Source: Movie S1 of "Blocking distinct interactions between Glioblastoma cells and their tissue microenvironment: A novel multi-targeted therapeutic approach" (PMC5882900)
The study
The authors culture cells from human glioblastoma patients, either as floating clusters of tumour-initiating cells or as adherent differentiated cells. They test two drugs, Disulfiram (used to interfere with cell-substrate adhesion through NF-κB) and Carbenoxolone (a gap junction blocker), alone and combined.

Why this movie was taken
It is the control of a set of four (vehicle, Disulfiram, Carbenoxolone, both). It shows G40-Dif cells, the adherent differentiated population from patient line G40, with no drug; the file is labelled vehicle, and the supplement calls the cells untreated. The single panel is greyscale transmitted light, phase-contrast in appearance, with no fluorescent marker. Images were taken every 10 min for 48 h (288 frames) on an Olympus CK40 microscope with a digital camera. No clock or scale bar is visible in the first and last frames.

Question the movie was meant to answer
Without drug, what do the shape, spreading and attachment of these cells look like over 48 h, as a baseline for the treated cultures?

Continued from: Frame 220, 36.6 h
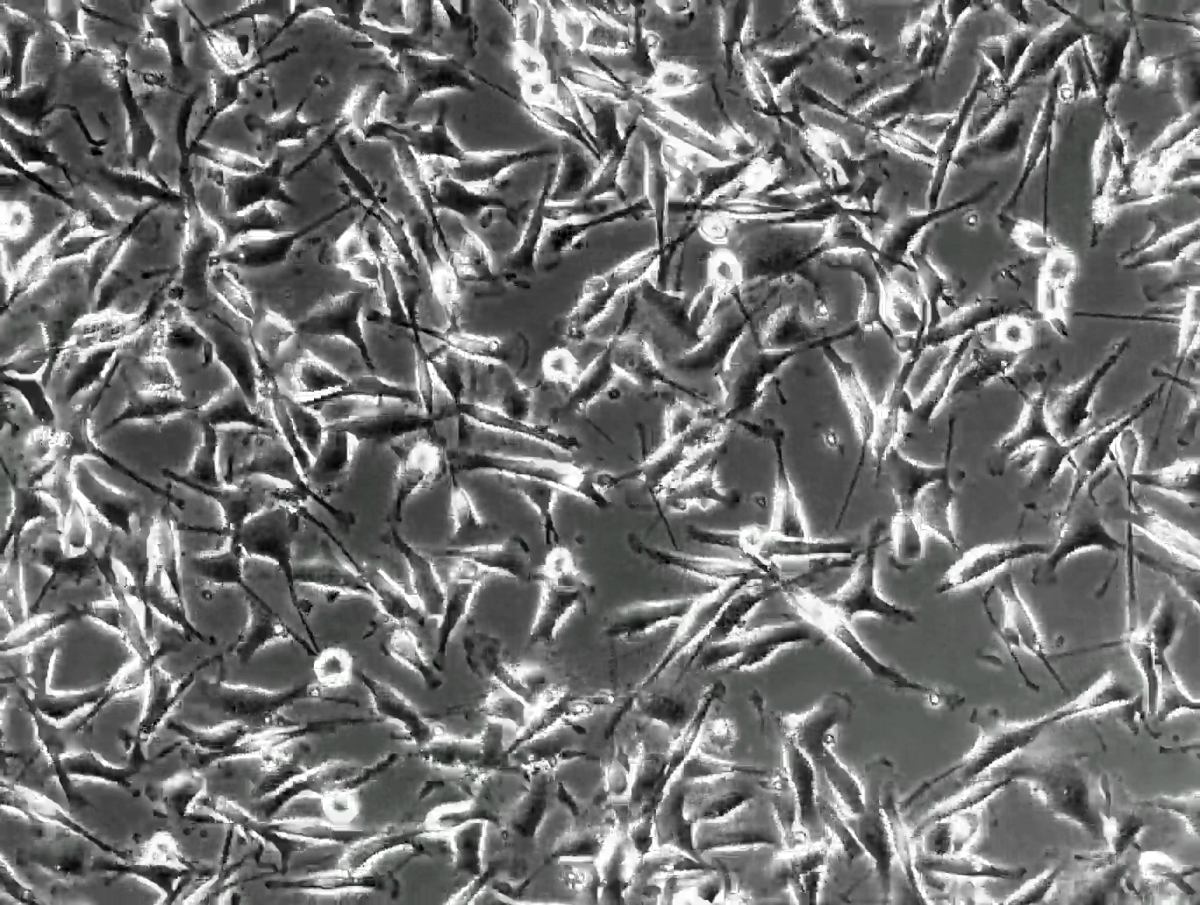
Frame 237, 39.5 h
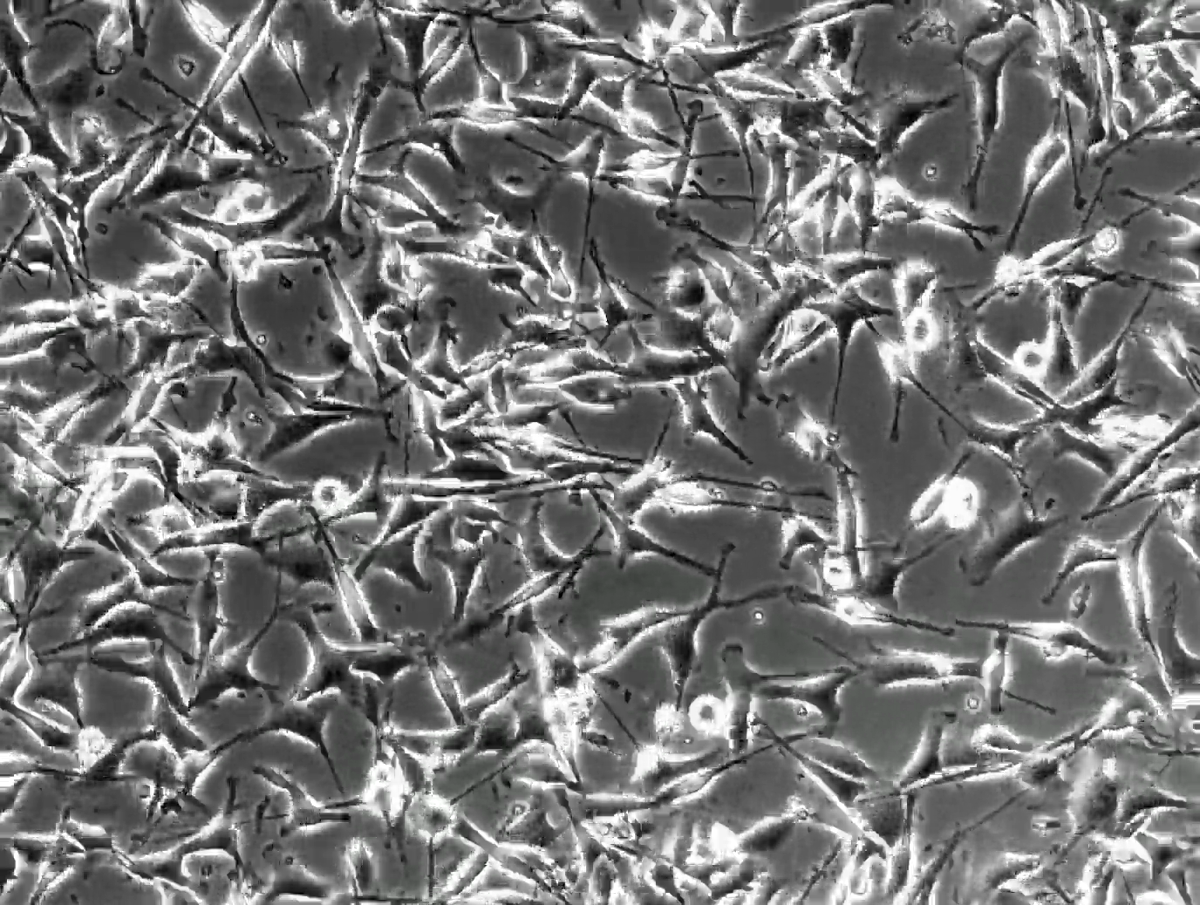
The culture probably goes through another run of divisions while its attached cells stay spindle-shaped. On the left, one round cell is single at 36.6 and 37.1 h, and another nearer the centre is single at 37.1 h; both look paired at 37.6 h and have given way to stretched cells by 38.1 h. At the edge of the open substrate right of centre, a third round cell is single at 38.1 and 38.5 h, forms a tight pair at 39.0 h, and elongated cells lie there by 39.5 h. These sequences fit cytokinesis and reattachment, though the daughters cannot be tracked and a clump crowds the third.

Rounding does not always resolve this way: near the right edge, a round cell occupies almost the same place throughout. It looks double at 37.6 h but single afterwards, so contact, delayed mitosis or weak adhesion are all possible.

The spindles radiating from one point disperse by 37.6 h, and cells crawl into part of the open substrate. Left of centre, spindles pack side by side by 39.0–39.5 h, perhaps aligning through contact.

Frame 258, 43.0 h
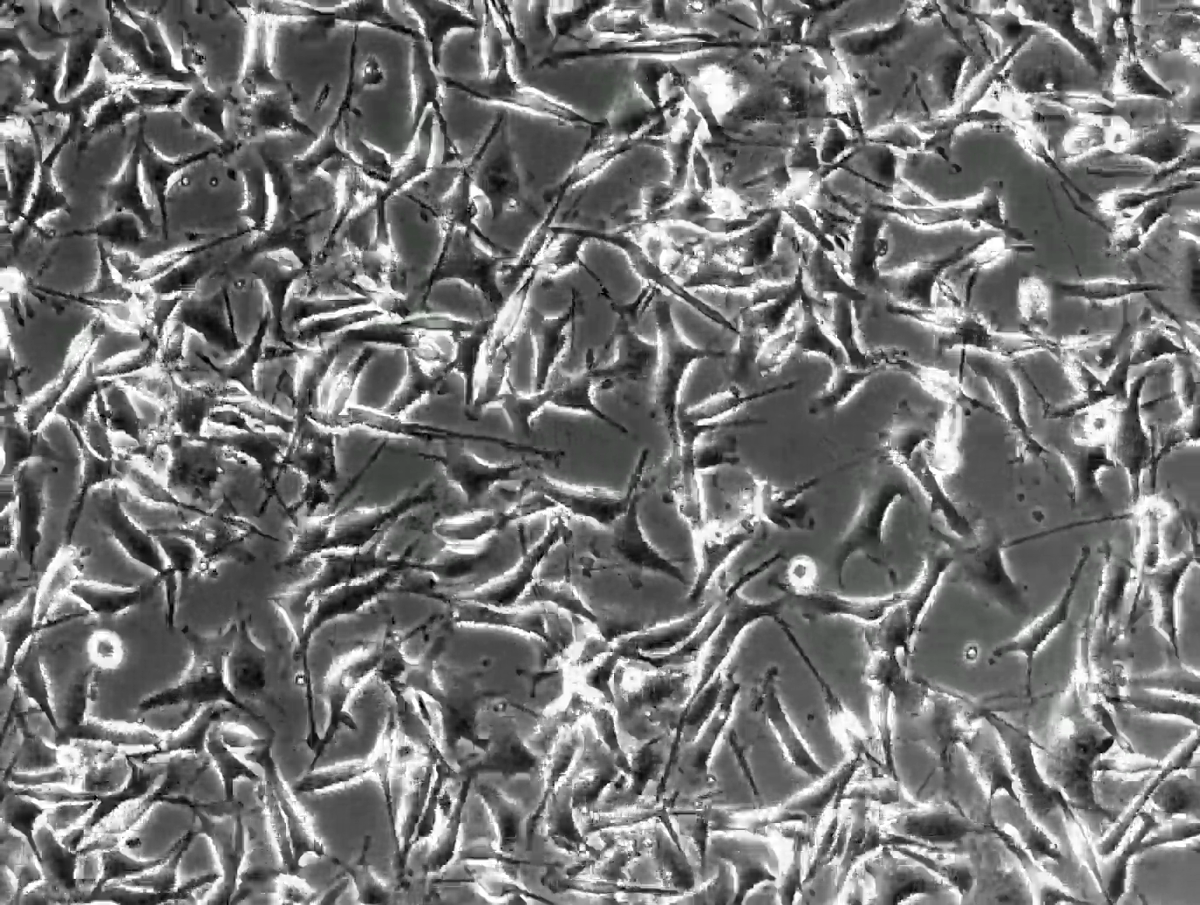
The culture probably goes through a local burst of mitotic rounding, while most other cells stay attached as spindles. Beside the open substrate at upper right, four round cells stand out by 40.1 h, where spindles mostly lay at 39.5 h. The lower two have become one lobed body or pair by 40.6–41.1 h, and the upper two a cluster of several lobes by 41.1 h. Most of the area holds stretched cells by 42.5 h. Cytokinesis and respreading fit, but cells merging or moving in could look similar. Left of centre, a round cell single at 41.8 h looks paired at 42.5 h and is replaced by spindles by 43.0 h, another division candidate.

The right-edge round cell drifts slowly but stays single, making ordinary mitosis unlikely. Another, right of centre, stays single from 41.8 h, and a new one appears at lower left by 43.0 h.

Nearby, a flat cell broadens and a thin, straight process lasts from 41.8 to 43.0 h, so some adhesions hold for over an hour.

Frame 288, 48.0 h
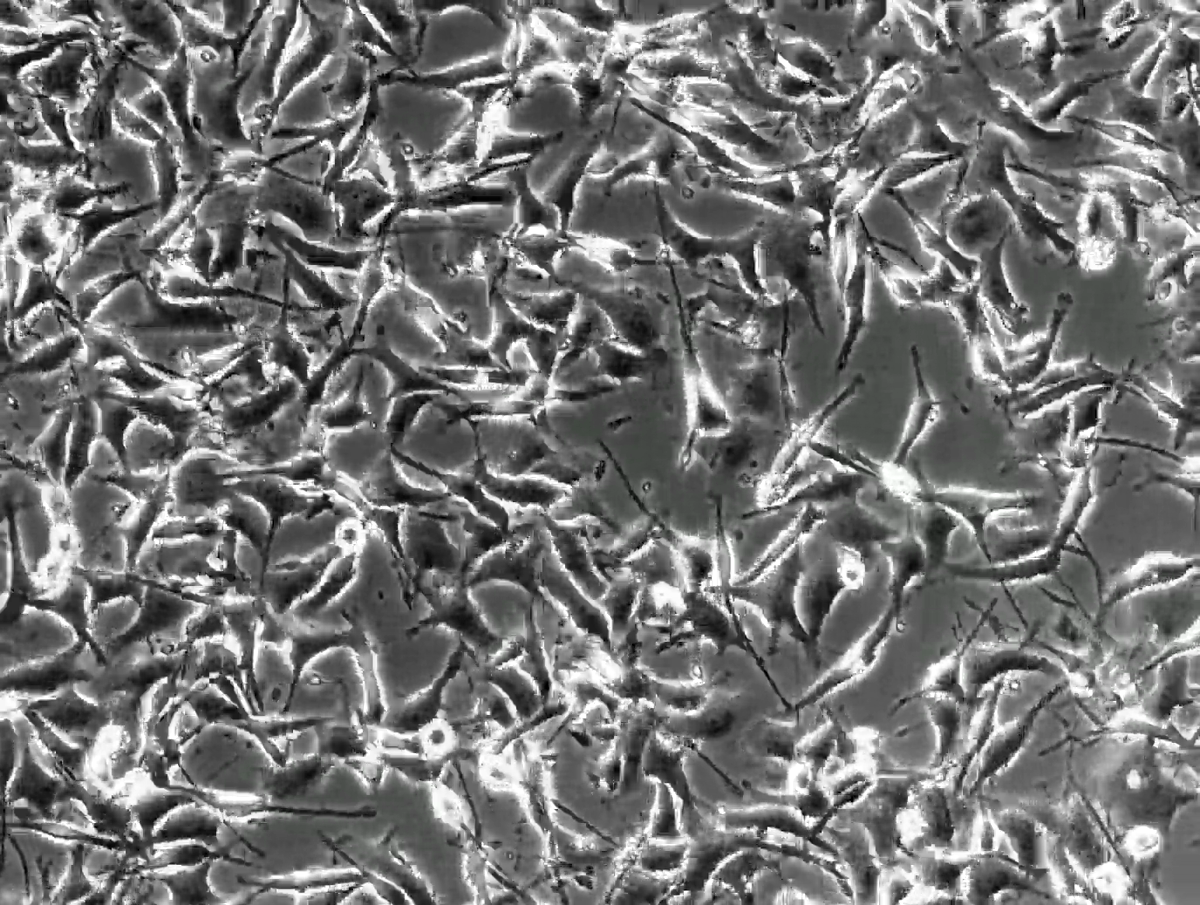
The untreated culture ends as it began in attachment and shape, motile and mostly spindle-shaped or three-pointed, without the progressive loss of adhesion that would undermine it as a baseline. It does not end at the same density: cells now cover roughly twice the area they covered at the start and overlap over most of the dish. Their layout changes a little less between successive images than early on, as expected when neighbours crowd the free substrate.

Division still adds cells. Near the upper right edge, a round cell single from 44.0 to 45.0 h is a pair from 45.2 h and spread by 45.7 h; at lower left, another, single to 45.7 h, is two-lobed by 46.0 h. Isolated round cells become more numerous from 46.3 h, especially on the lower left, and ease by 48.0 h while stretched cells still dominate, so this is not a third field-wide retraction.

Cells around the bare substrate right of centre keep remodelling its edges. Spindles converge at its upper margin by 47.2 h and point into the gap, while at its lower margin a bright cell body appears to hold its place from 45.5 h. A thin process spans upward from there at 47.2 h; by 48.0 h several thicker processes radiate instead, perhaps from overlapping cells.

The round cell right of centre, seen since before 42 h, is still single at 48.0 h. It barely moves until about 45 h, then drifts, and it is smaller than cells that round up to divide, so it is probably arrested, weakly attached or dying.

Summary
Differentiated G40 glioblastoma cells grip the dish, probably through integrin adhesions, and crawl by protruding at one end while contracting and releasing the other. At 0 h they are sparse spindles, three-pointed cells and a few broad sheets. They move continually, and their contacts form and break within hours. Many cells shorten or round around 8.7 h, and again, mainly in the left half and centre, at 22.4–22.9 h. They re-elongate within about 20 minutes the first time and by about 23.2–23.4 h the second, so most had kept their grip.

The cells also become much denser: the area they cover roughly doubles, from scattered at 0 h to a crowded, overlapping network at 34.0 and 48.0 h. Division drives at least part of this. In open space, round cells can be followed into pairs and then into spreading daughters (at 0.5, 6.9, 12.2, 15.4, 26.3 and 33 h, among others), usually within about half an hour of pairing. Immigration may also contribute. Gaps of bare substrate persist at 48.0 h.

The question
The movie answers this clearly for shape and attachment, but only partly for spreading. Without drug, most cells remain attached, elongated and motile for 48 h (0.0, 12.4, 25.1, 34.0 and 48.0 h), with no progressive detachment. Broad spreading is occasional and transient, and crowding makes single-cell outlines hard to judge by 34.0 h. A minority of round cells is always present, and brief retraction occurs without drug, so only sustained or more extensive rounding should count as a drug effect. The companion movies pass that test in part: with Disulfiram, cells crowd much as here until about 28 h, then covered area falls and nearly all are round, clustered and almost motionless at 48 h; with both drugs, covered area falls from about 4 h and movement has nearly stopped by about 8 h; with Carbenoxolone alone, the culture crowds and keeps moving much like this one. Phase contrast shows neither adhesion strength nor gap-junction coupling, and one field per condition gives no measure of variability.

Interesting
First, many cells retracted together at 8.7 and 22.6 h and then recovered. A shared disturbance, such as temperature, or coordinated contractility could explain this. I am fairly sure of the retraction but unsure of the cause. Logging temperature across several fields, with and without a ROCK inhibitor, would help.

Second, cells show more needle-thin, straight processes after the start, some spanning gaps (34.0 h). They could be stretched tails or membrane bridges; in other work, glioblastoma cells form tumour microtubes, very long membrane protrusions that serve as communication channels [PMC12916726]. Their presence is clear, but their identity is a guess. Membrane and actin labels, connexin43 staining, dye transfer and laser cutting would separate these possibilities.

Third, round cells have at least two fates. Some divide and respread within one to two hours. Others persist: one small body, about three-quarters the width of a dividing cell, stayed round in nearly one place from about 2 h to at least 17.7 h, and probably to 21.7 h, and a similar one from before 42 h to 48 h. I am fairly confident of the two fates, but whether persistent ones are arrested, weakly attached or dead is a guess. H2B-labelled chromatin with a caspase reporter and a death dye, imaged every 2–3 minutes, would distinguish them.

